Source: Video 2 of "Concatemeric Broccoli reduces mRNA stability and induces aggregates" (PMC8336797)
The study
Broccoli is a short RNA sequence that binds a small cell-permeable dye (DFHBI or a derivative), which is non- or only weakly fluorescent until bound. The authors put 4 to 128 dye-binding sites in a row behind the mCherry coding sequence and test how the tagged mRNA behaves in cells.

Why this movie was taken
It is one of several recordings made at different frame rates to see how the Broccoli signal can be filmed in live cells. Human 293T cells were transiently transfected with the mCherry-32x Broccoli plasmid, so cells may differ in expression. Green is the dye bound to Broccoli RNA (488 nm channel), plus possible cellular autofluorescence; mCherry is not evident in the frames seen. Single panel, live spinning disk microscopy, 100 ms exposure, one frame every 5 s; 360 frames would be about 30 min if every time point is kept. No clock or scale bar; the methods give 130 nm per pixel, so the field is about 133 µm wide if not rescaled.

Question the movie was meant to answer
How does the green Broccoli signal behave over time, in brightness and in location, when cells are exposed once every 5 s?

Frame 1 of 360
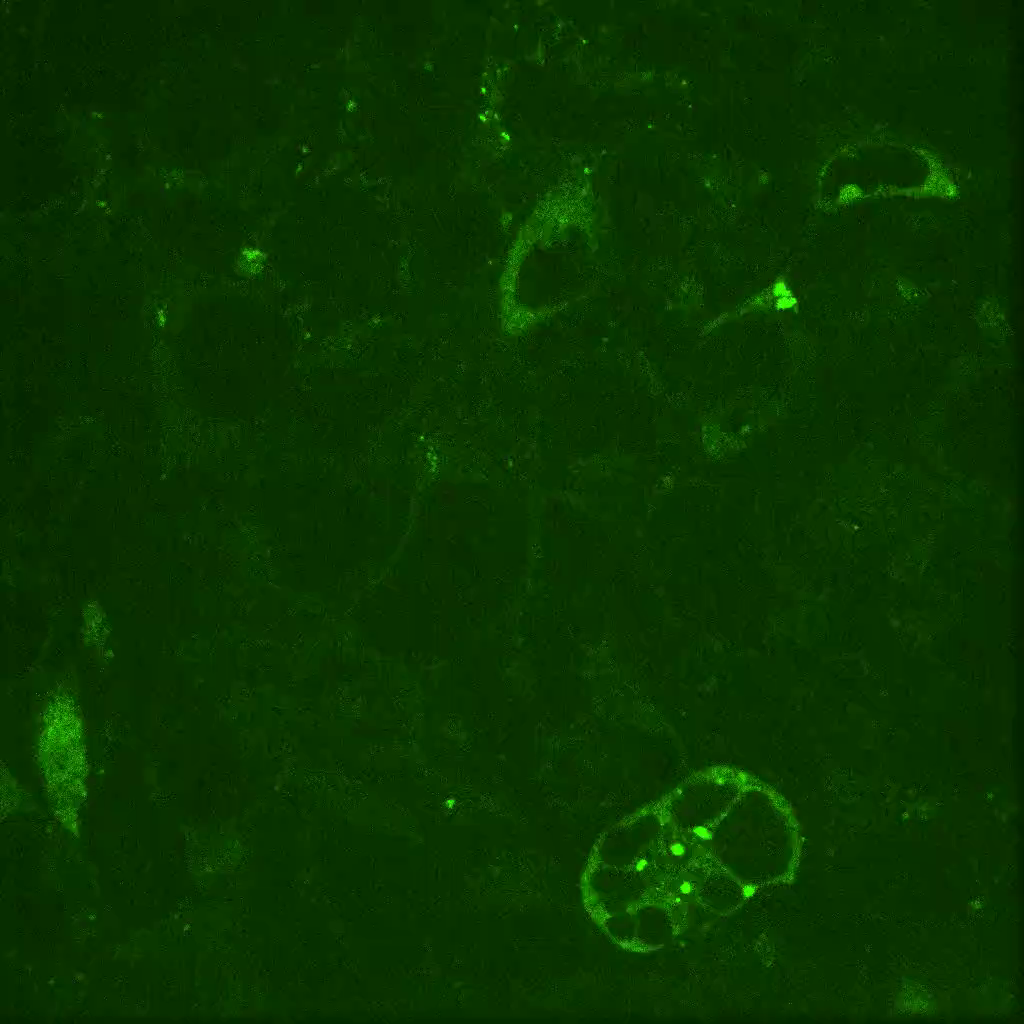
These human 293T cells took up the plasmid by transient transfection. The nucleus of a cell expressing it transcribes mCherry mRNA carrying 32 dye-binding sites, which normally would be exported to the cytoplasm for translation and eventual decay. Each folded Broccoli site holds a DFHBI-type dye in a fluorescent form. In the related Spinach aptamer, light isomerises bound dye, which can then escape, a reversible loss [PMC8016939]. In a companion recording of these same cells, probably made just before this one, continuous exposure removed over 80% of the bright cytoplasmic signal within about 20 frames. Here it is back to roughly two-thirds of that recording's starting level, which fits fresh dye refilling the sites. The movie tests whether 5 s between exposures keeps that balance and whether the RNA moves.

Expression is probably very uneven: a few cells stand out, while most of the field is near background, where faint signal could be autofluorescence or unbound dye. The elongated cell in the upper middle fills its cytoplasm diffusely around a dark oval, probably the nucleus, as expected for exported mRNA, though a vacuole would look similar. The lower cell, nearly 30 µm long, is heavily vacuolated: its signal is confined to a rim and thin strands of cytoplasm between dark compartments, which suggests stress or dying. Its compact foci, 1–2 µm across, are too large and bright to be single mRNAs. They also went dark under continuous exposure, so exchangeable dye, perhaps on RNA clusters, is likelier than stable autofluorescence; vesicles holding dye remain possible.

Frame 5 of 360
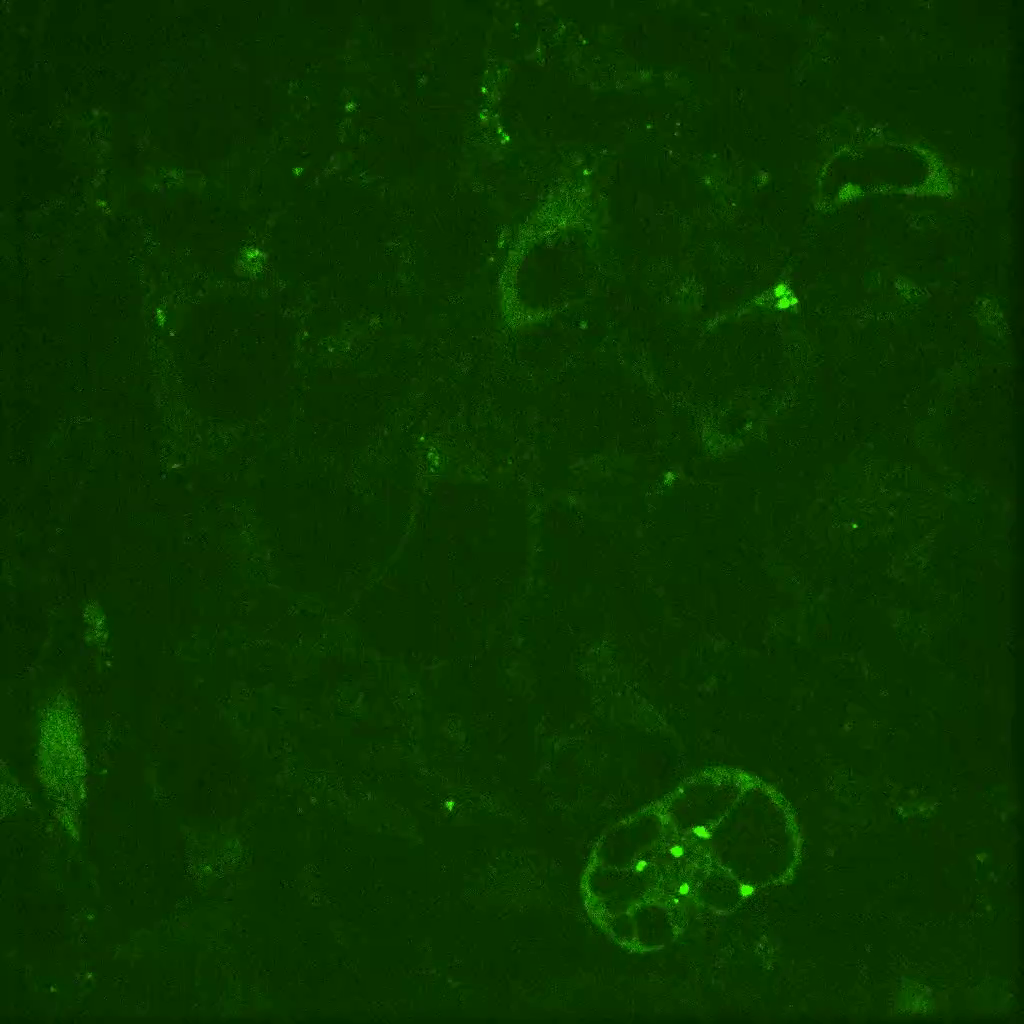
The diffuse signal is already fading after about 20 s and five exposures. It drops by roughly a quarter in the vacuolated, elongated and spindle-shaped cells and slightly more in the crescent-shaped cell near the top. mRNA decay is probably too slow to explain a drop shared by separate cells. More likely, each exposure converts or bleaches some bound dye, and 5 s does not fully restore it. Bleaching autofluorescence probably adds little, because the faint texture of the dim cells barely changes; a slight focus drift could contribute.

The large foci of the vacuolated cell stay bright and almost fixed relative to its strands, so they are not drifting freely through the cytoplasm. Their persistence does not prove stable RNA, because they are saturated and can hide some loss. Smaller puncta in other cells shift or change brightness between exposures, which would suit vesicles jostling or moving through the focal plane as well as RNA granules. The vacuoles keep their arrangement, so that cell is not visibly collapsing yet.

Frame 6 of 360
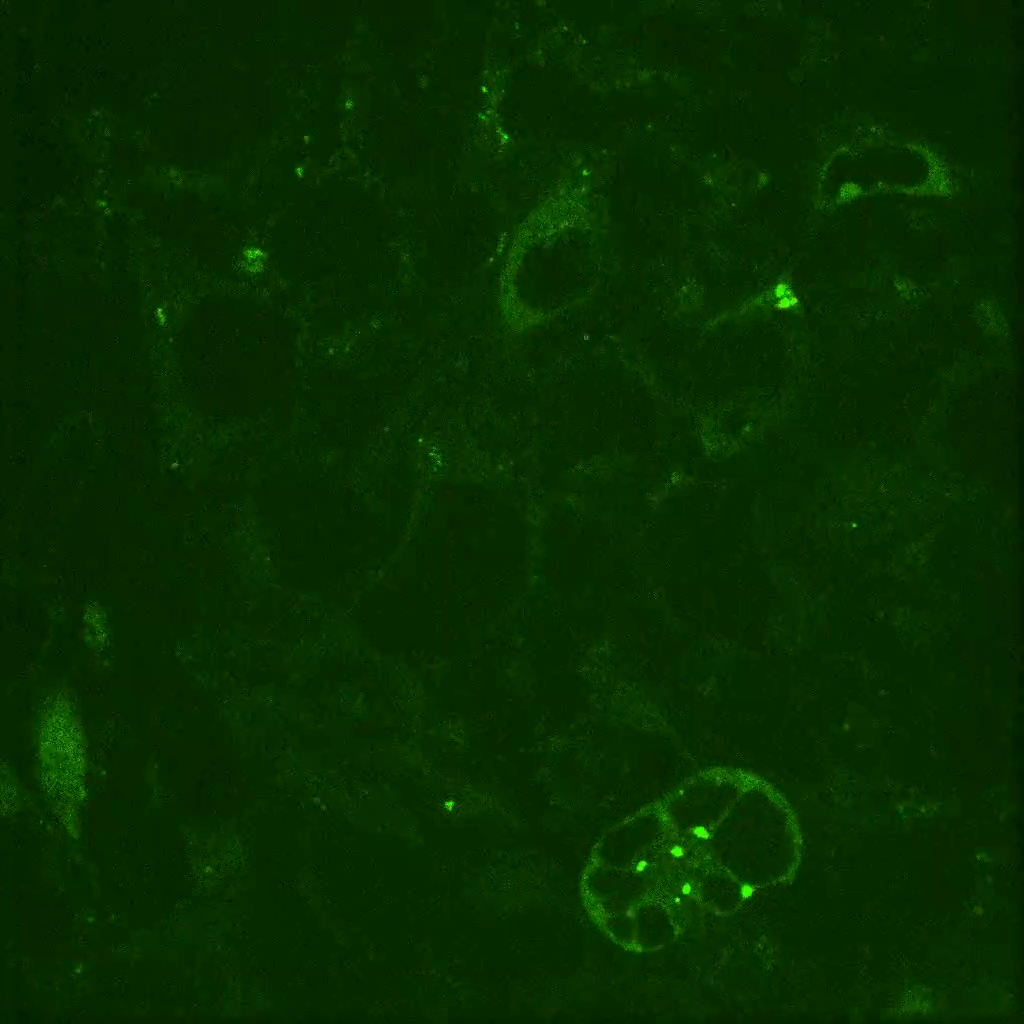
Over this 5 s step the cells hold their tagged RNA signal nearly steady. The rim and strands of the vacuolated cell and the cytoplasm of the elongated and crescent-shaped cells still stand out about as well from their surroundings. The slight darkening also reaches areas with almost no signal, so it probably comes from background or video encoding and adds no support for dye loss in the cells.

The vacuolated cell keeps its compartments and large foci in place; one central focus shifts by only a fraction of a micrometre, as if held in crowded cytoplasm or jostled with a strand. Elsewhere, a small compact spot near the field's centre becomes fainter and more spread out. A vesicle or granule leaving focus could do this, so it is not evidence of RNA dispersing.

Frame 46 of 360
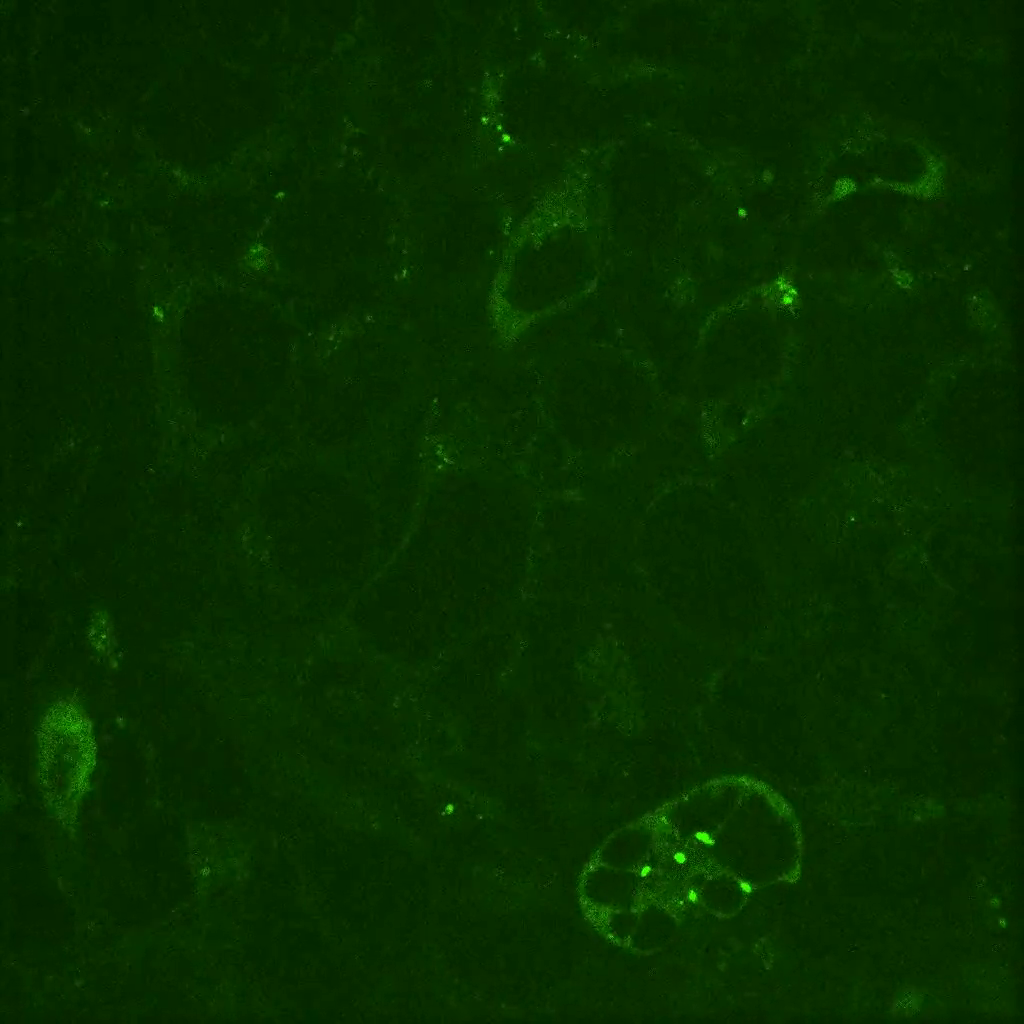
The tagged RNA signal now fades slowly. After 40 more exposures over about 200 s, the diffuse signal of the vacuolated and elongated cells is lower by only about a fifth, less than they lost in the first 20 s. Exchange with fresh dye probably now nearly balances loss. Autofluorescence can account for little of what remains, since these same cells went almost dark when filmed without pauses.

In the vacuolated cell, the four inner large foci shift together by about 1 µm, while the one at the rim barely moves. This suggests slow rearrangement of the strands and vacuoles holding them, rather than free diffusion. The compact cluster in a neighbouring cell loosens into separate, dimmer spots, which fits a group of vesicles or granules spreading or leaving focus.

The elongated cell extends its lower tip, and the spindle-shaped cell broadens and gains a darker interior, perhaps its nucleus coming into the focal plane. Cell movement therefore accounts for some local brightness changes.

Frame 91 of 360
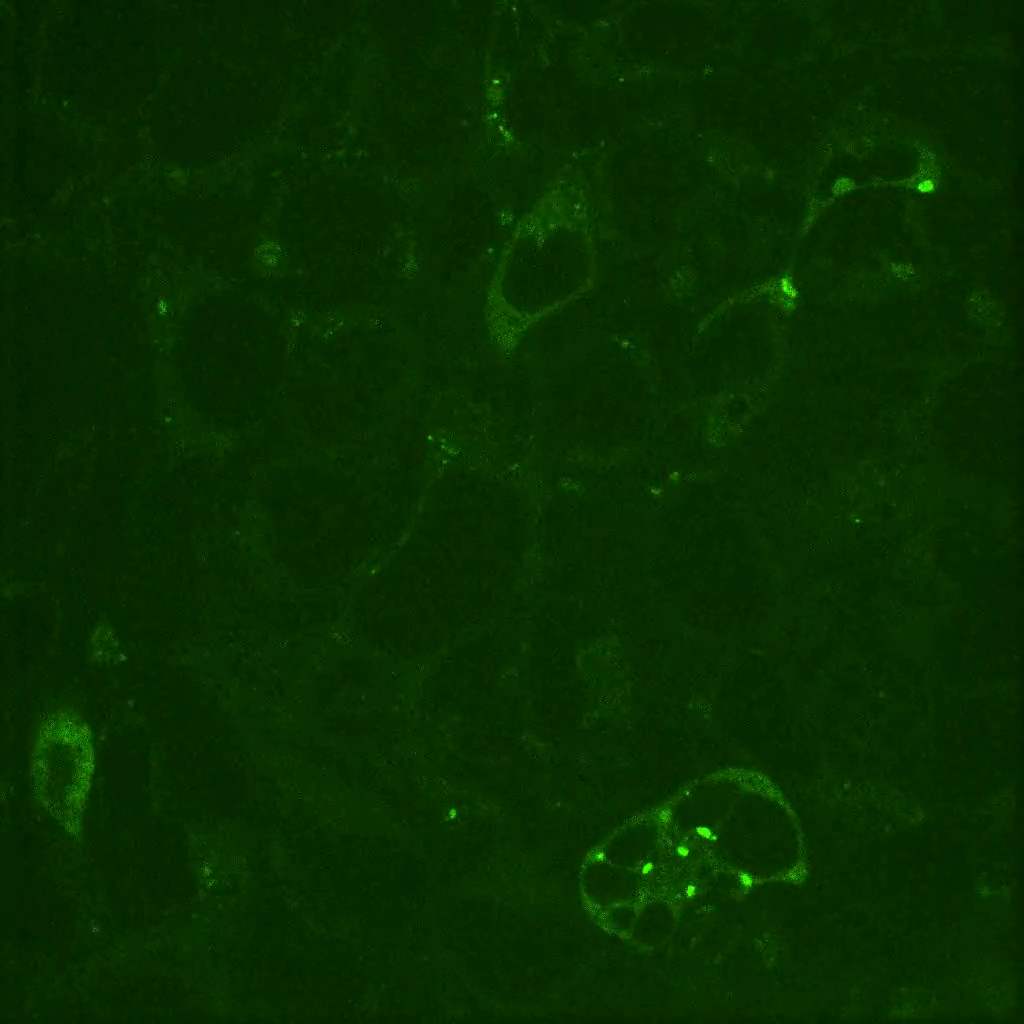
Diffuse Broccoli signal falls only slightly over these 225 s: the elongated cell holds its level, while the vacuolated cell loses a few per cent and its far rim thins. This supports dye exchange roughly keeping up with light-driven loss.

Most change is now in location. The crescent-shaped cell gains a bright focus at its far end, which flashes once, disappears and then stays strong for the last 75 s. A thin process also becomes visible between this cell and the neighbour's cluster, probably cytoplasm squeezed between unlabelled cells. That cluster dims and then becomes compact and bright again, so its earlier loosening was reversible, favouring vesicles or granules moving through focus over RNA dispersing.

In the vacuolated cell, the round compartment beside the rim focus gradually loses its outline. It may have shifted out of plane, collapsed or fused with another. A focus flares at the opposite rim and then weakens within about 20 s, too abruptly for new transcription to be a likely cause, while the inner foci persist.

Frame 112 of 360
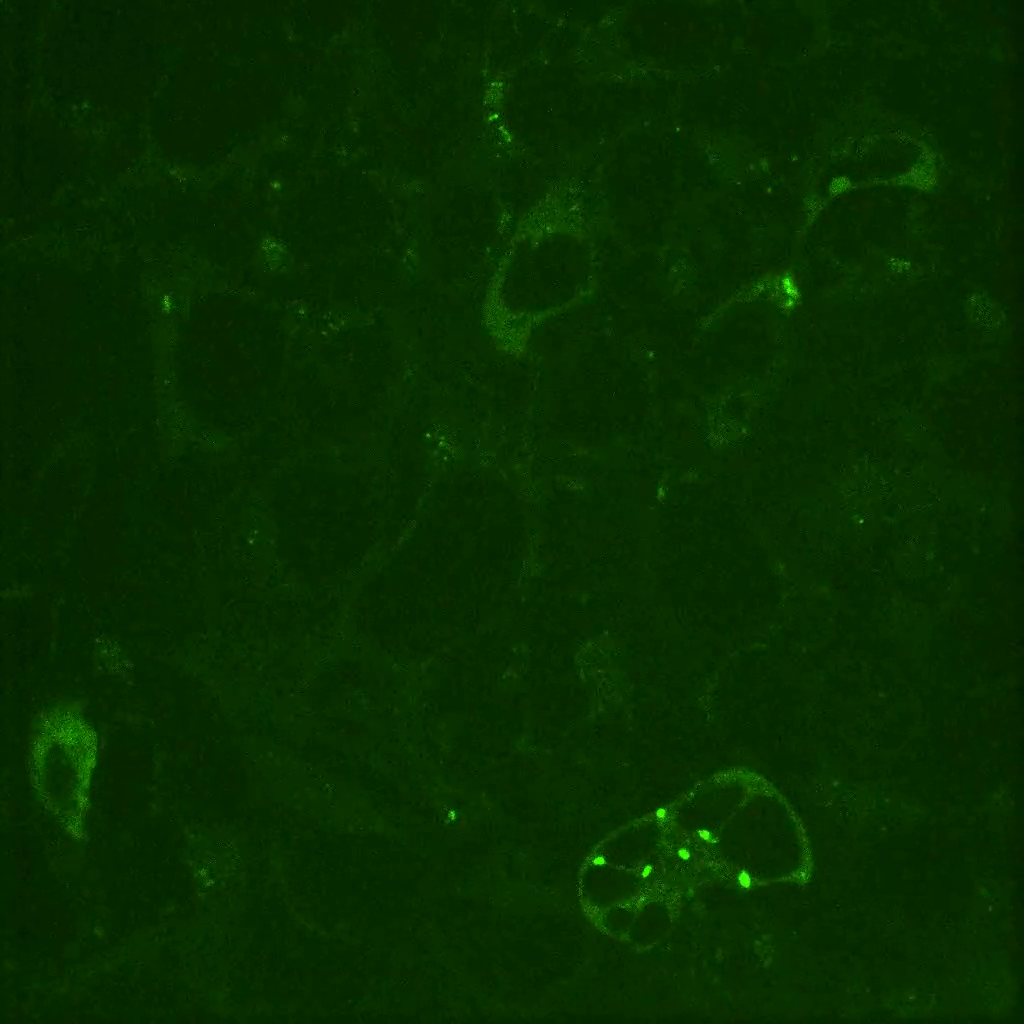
The vacuolated cell reshuffles its bright foci over these 105 s while its diffuse signal holds, as it does in the elongated cell, so dye loss and replacement still look roughly balanced. Two foci at its rim strengthen, one by about 30 s and the other more gradually, as diffuse signal sharpens into a spot. Meanwhile the lowest inner focus fades until it is lost, so the inner foci do not all persist. Opposite changes within one cell argue against bleaching as the main cause; bodies moving through the focal plane are likelier, though local gathering and dispersal of material is possible.

The thin partition beside the largest compartment, present since the start but barely traceable as this interval opens, becomes distinct again in the second half. It probably returns to focus between neighbouring vacuoles, consistent with rearrangement rather than collapse.

The crescent-shaped cell keeps its far-end focus at full strength to 50 s and has lost it by 60 s, while the surrounding cytoplasm stays labelled. Such an abrupt loss suits a mobile vesicle or granule leaving the plane better than RNA decay.

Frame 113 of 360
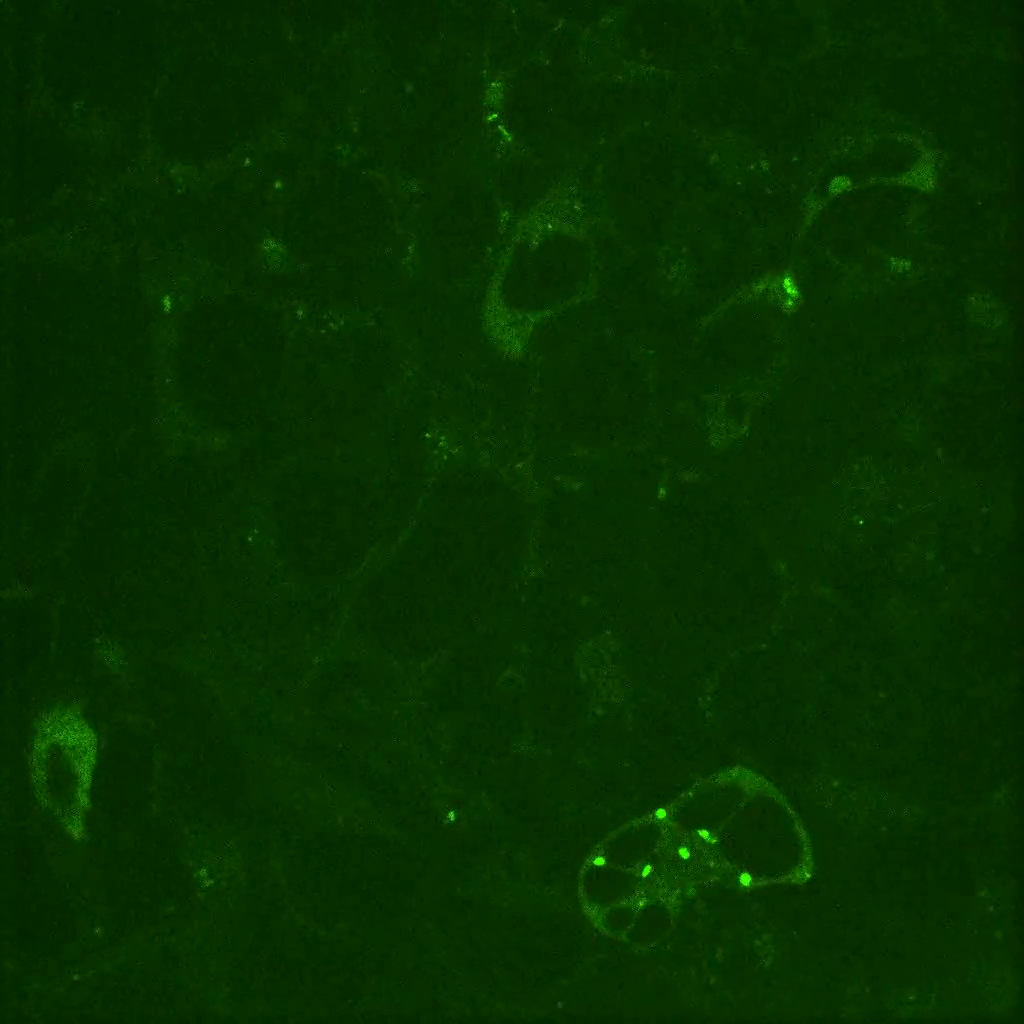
Little changes in the cells over these 5 s. The vacuolated cell keeps its inner and rim foci in place, and the thin strand across its largest compartment is still there, so this partition is a lasting structure rather than a one-frame flicker. Its rim and the elongated cell's cytoplasm also keep their diffuse signal. The faint overall brightening includes nearly empty areas, so it does not indicate dye recovery on Broccoli.

The smallest puncta behave differently: isolated ones in the dim upper half of the field vanish while another appears, and the spots in the chain above the elongated cell look less distinct. Small vesicles or granules could leave the focal plane in 5 s, though noise could hide spots this faint. In other work, single mRNA particles often diffuse a micrometre or more in this time, so this frame interval probably suits slow, large bodies better than tracking individual mRNAs.

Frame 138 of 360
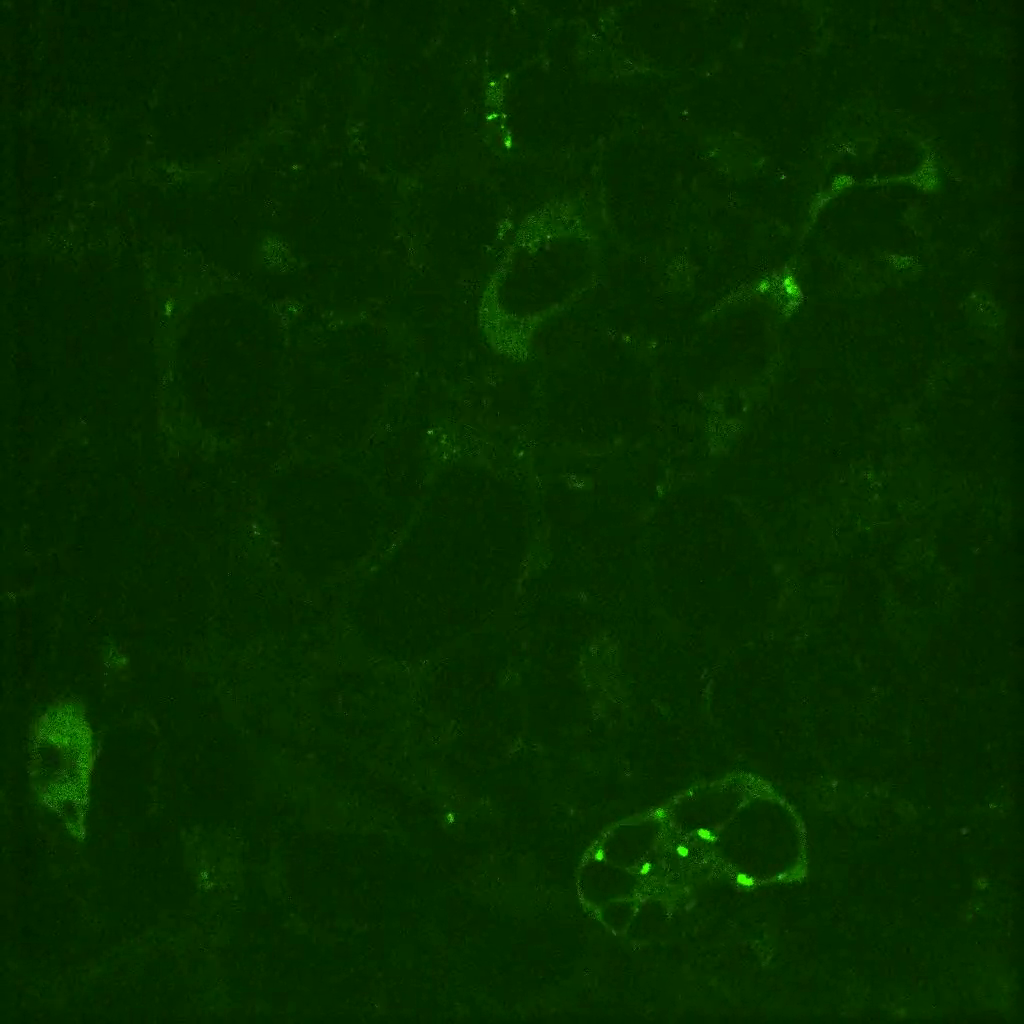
The spindle-shaped cell rearranges its interior while keeping its diffuse signal. Its single long dark space begins to be bridged by labelled cytoplasm at about 40 s and is clearly split by 60 s. The band then thickens, leaving two smaller spaces by 125 s. My earlier suggestion that this space was the nucleus now looks doubtful: vacuoles shifting through the focal plane fit better, although cytoplasm sliding over a nucleus remains possible.

The vacuolated cell also keeps remodelling. The strand beside its largest compartment becomes a more distinct boundary around a rounder vacuole, while its lower rim grows faint and discontinuous, probably as that edge leaves focus. Its upper rim focus stays bright until about 85 s, then weakens sharply as the inner foci persist, again favouring local movement over shared bleaching.

The elongated cell's cytoplasm does not dim over these 25 exposures, so dye replacement seems to balance loss there. The vacuolated cell's total falls by about a tenth, probably because part of its rim leaves the plane.

